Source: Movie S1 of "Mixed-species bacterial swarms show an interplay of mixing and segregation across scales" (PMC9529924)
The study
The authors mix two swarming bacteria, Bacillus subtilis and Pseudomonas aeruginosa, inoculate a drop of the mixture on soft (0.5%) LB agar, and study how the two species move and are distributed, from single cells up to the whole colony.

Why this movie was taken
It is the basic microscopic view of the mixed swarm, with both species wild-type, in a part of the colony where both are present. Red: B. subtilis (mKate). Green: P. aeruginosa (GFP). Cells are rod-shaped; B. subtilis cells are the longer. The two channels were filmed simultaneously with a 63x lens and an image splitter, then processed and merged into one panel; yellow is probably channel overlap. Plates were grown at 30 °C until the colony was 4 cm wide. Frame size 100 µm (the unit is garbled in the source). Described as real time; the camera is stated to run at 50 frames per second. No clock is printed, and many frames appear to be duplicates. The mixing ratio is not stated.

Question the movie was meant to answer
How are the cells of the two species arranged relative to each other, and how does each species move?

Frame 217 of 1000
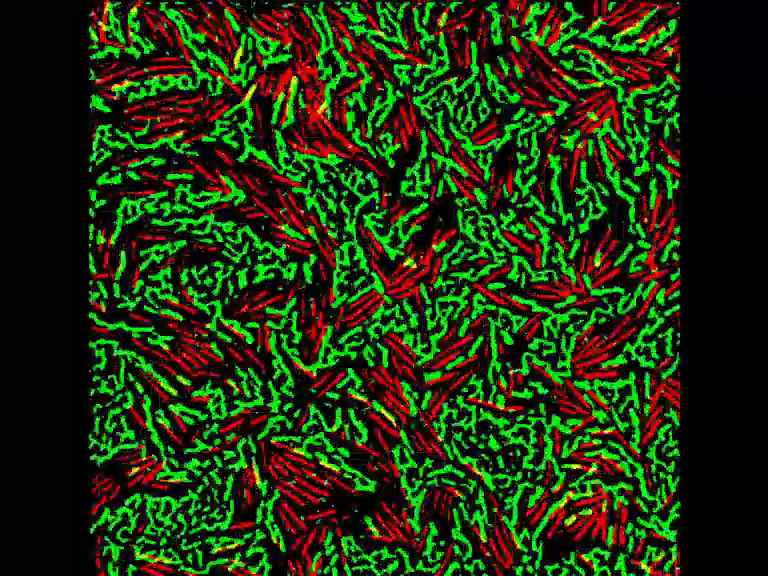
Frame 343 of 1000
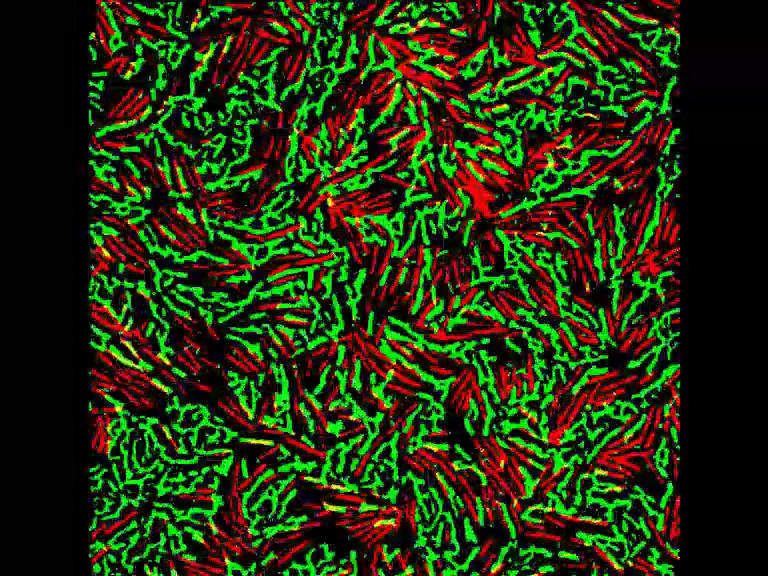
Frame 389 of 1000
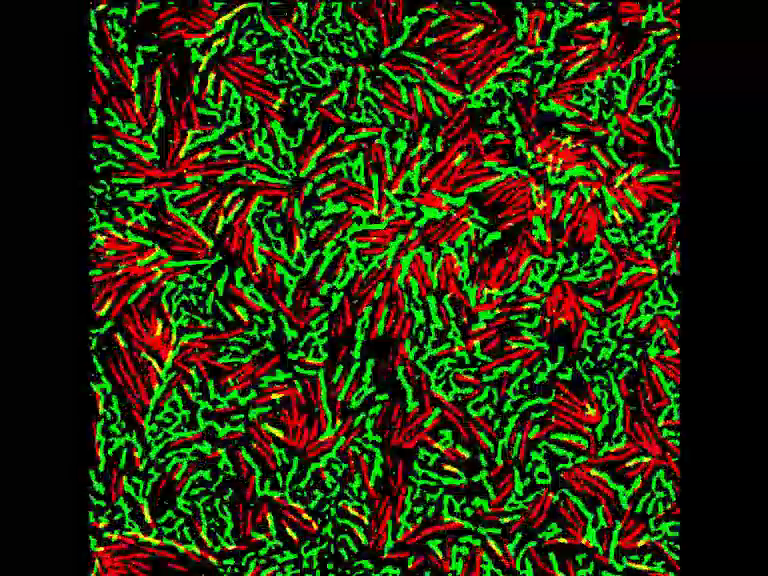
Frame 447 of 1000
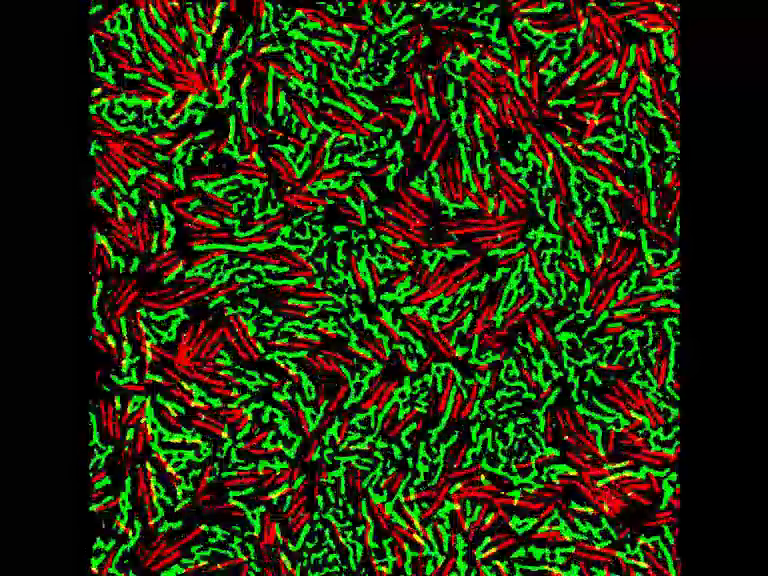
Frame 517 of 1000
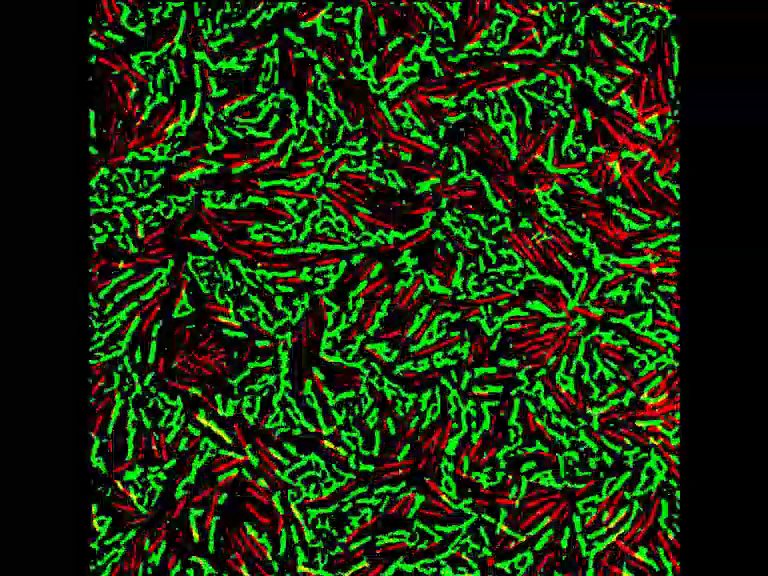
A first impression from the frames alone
Whirl-like patterns repeatedly put disordered P. aeruginosa in the core and aligned B. subtilis toward the rim. Seen: P. aeruginosa-rich cores partly ringed by B. subtilis arcs occur at 217, around 599, at 799 and at 979. At 745 P. aeruginosa curl in the core of the hook with B. subtilis bending round one side, but at 659 P. aeruginosa form much of the arc themselves. I did not see a clear inverse case, a B. subtilis-rich core ringed by P. aeruginosa. Inference: whirls may sort species radially, because long, faster rods persist in the sheared rim and short, slower ones collect in the slow core. That would turn transient vortices into a mixing-and-sorting engine. Selection bias is a risk, since arcs of long rods are easier to see.

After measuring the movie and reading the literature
Whirls ring P. aeruginosa-rich spots; no sorting seen
In a mixed swarm, 467 of 680 short-lived whirls (358 expected by chance) had a smaller share of B. subtilis at the centre than in the ring around it, but the bias is small, was partly there before the whirl began and did not grow while the whirl lasted.

First, what cannot be tested: there is one movie, with no strain control, so cause is open and nothing here extends beyond this field of view.

The two species live in separate small patches, B. subtilis fast and in aligned packs, P. aeruginosa slower. The first reader saw whirls with P. aeruginosa inside and B. subtilis around, and asked whether whirls sort the species.

I located whirls from motion alone. They are real: the two colour channels agree on where the flow rotates (r = 0.76). In 467 of 680 tracked whirls the ring has a larger B. subtilis share than the core, against 358 expected at the same places at random times (range 336-383); among longer-lived whirls it is 96 of 121 against 61 (39). On average the share is 0.39 at the centre, 0.475 at about 9 µm and 0.445 farther out; random centres are flat (14). Both halves of the movie agree, and saddle points barely show it (27).

It is weaker than the stills suggest. Sixty-three of 680 whirls are clearly reversed, somewhat fewer than chance (39), so inverse cases do exist. Near the six named places only three fit, and 217 and 599 are reversed (19; positions are estimates). B. subtilis lies along the rim, but P. aeruginosa is no more disordered in cores than elsewhere (15), and the green maze partly reflects processing (35).

Sorting is not seen. Three kept frames before a whirl is detected its future core already has a low share, 0.400; it is 0.411 in mid-life and 0.386 after, changes within error (276 whirls, 39). The ring gains B. subtilis during the whirl (0.444 to 0.468) and loses it afterwards. The core-ring contrast grew in 137 of 283 tracks, a coin toss (39). A change below about 0.02 would be missed. Most whirls turn only a small part of a circle, though smoothing understates this (17). This fits packs of fast rods passing round a slow patch.

Local speed predicts about a third of the contrast (19). The rest may be geometric, long rods lining a curved rim; that is inference. Against a rotation-specific story: converging and diverging flow is linked to composition more strongly than rotation (27), the contrast vanishes in the most divergent vortices (36), high-vorticity speed minima show little core deficit (16), and the two rotation senses differ without explanation (27).

The source paper reports patches and speeds (Figs 1-5; 7, 8, 22, 23, 40; supplement 21, 34, 35), not whirl-centred composition in the text I read (6, 20, 33). Segregation by motility is known in active colloids (32). Verdict: a real, small spatial association; the sorting engine is not supported.

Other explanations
1. Whirls sort the species over their life (first reader). For: static profile has the predicted shape; core is lowest just after the whirl (0.386), but after minus before is -0.014, SE 0.011, not significant (39). Against: no age trend, contrast grows in 137/283; core low beforehand; small rotation. A change under about 0.02 over a whirl is not excluded. About 8%.
2. Selection by eye. For: only 3 of 6 places fit. Against: blind detection beats chance, 467/680 vs 358. It exaggerates the effect. About 5% as whole cause.
3. Detection bias (green flow is easier to read). Against: red-only detection gives the same or stronger profile (14); correlation heights at vortices equal the average (36). Planted vortices were found 100% of the time, so that control was too easy to be informative (19). About 5%.
4. Convergence or thickness changes. For: sinks are P. aeruginosa-rich (core 0.34, n=537), sources B. subtilis-rich (0.58, n=434), stronger than the vortex link (27); in the most divergent fifth of vortices the rim-core difference vanishes (-0.003) (36). Against: mean divergence at vortex centres is near zero and, compared with all points in the same divergence bin, an excess of 0.04-0.06 remains (36). About 12%.
5. Image processing: raw green in Fig. S4 is a near-continuous carpet, so the 'disordered' maze is at least partly rendering (35, inference). It undermines the texture claim more than the share. About 5%.
Unexplained: contrast differs with rotation sense, 0.046 vs 0.083 (27).

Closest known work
Nearest opened: PMC9529924 (source): same cells and movie; patch segregation and speed contrast. PMC13663720 (passages opened, 32): fast and slow active colloids segregate by motility, slow particles pushed by fast polar clusters; same kind of physics, not bacteria, and no vortex-centred profile in the passages returned.
Also opened in passages: PMC7963483 (38): B. subtilis swarm jamming and islands, single species. Not opened, abstract only: PMC6002404 (roller vortices and inert scatterers).
What is left as new: in this movie, the B. subtilis share around whirls found blind, with a saddle control, and its lack of change with whirl age. All ten searches (10-12, 24-26, 29-31, 37) found no such report; they cover open papers by title and abstract only.

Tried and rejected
Came out against the claim: sorting with age (17, 19, 39); disordered cores (15); no-inverse-case statement (14, 28, 39); speed minima with high vorticity show only core 0.438, rim 0.464 (16), so the core deficit depends on how a whirl is defined; long tracks (>=8) have core 0.426 against a random-time range of 0.434-0.464, a small deficit, so more than half of their contrast is rim gain (39).
Rejected as whole cause: eye selection (14, 39), mask threshold (18), channel-specific detection (14), divergence (36), speed (19; the smoothed speed field may understate it). The synthetic control was uninformative (19). Absolute speeds and lifetimes are not given because the clock and duplicated frames are uncertain.

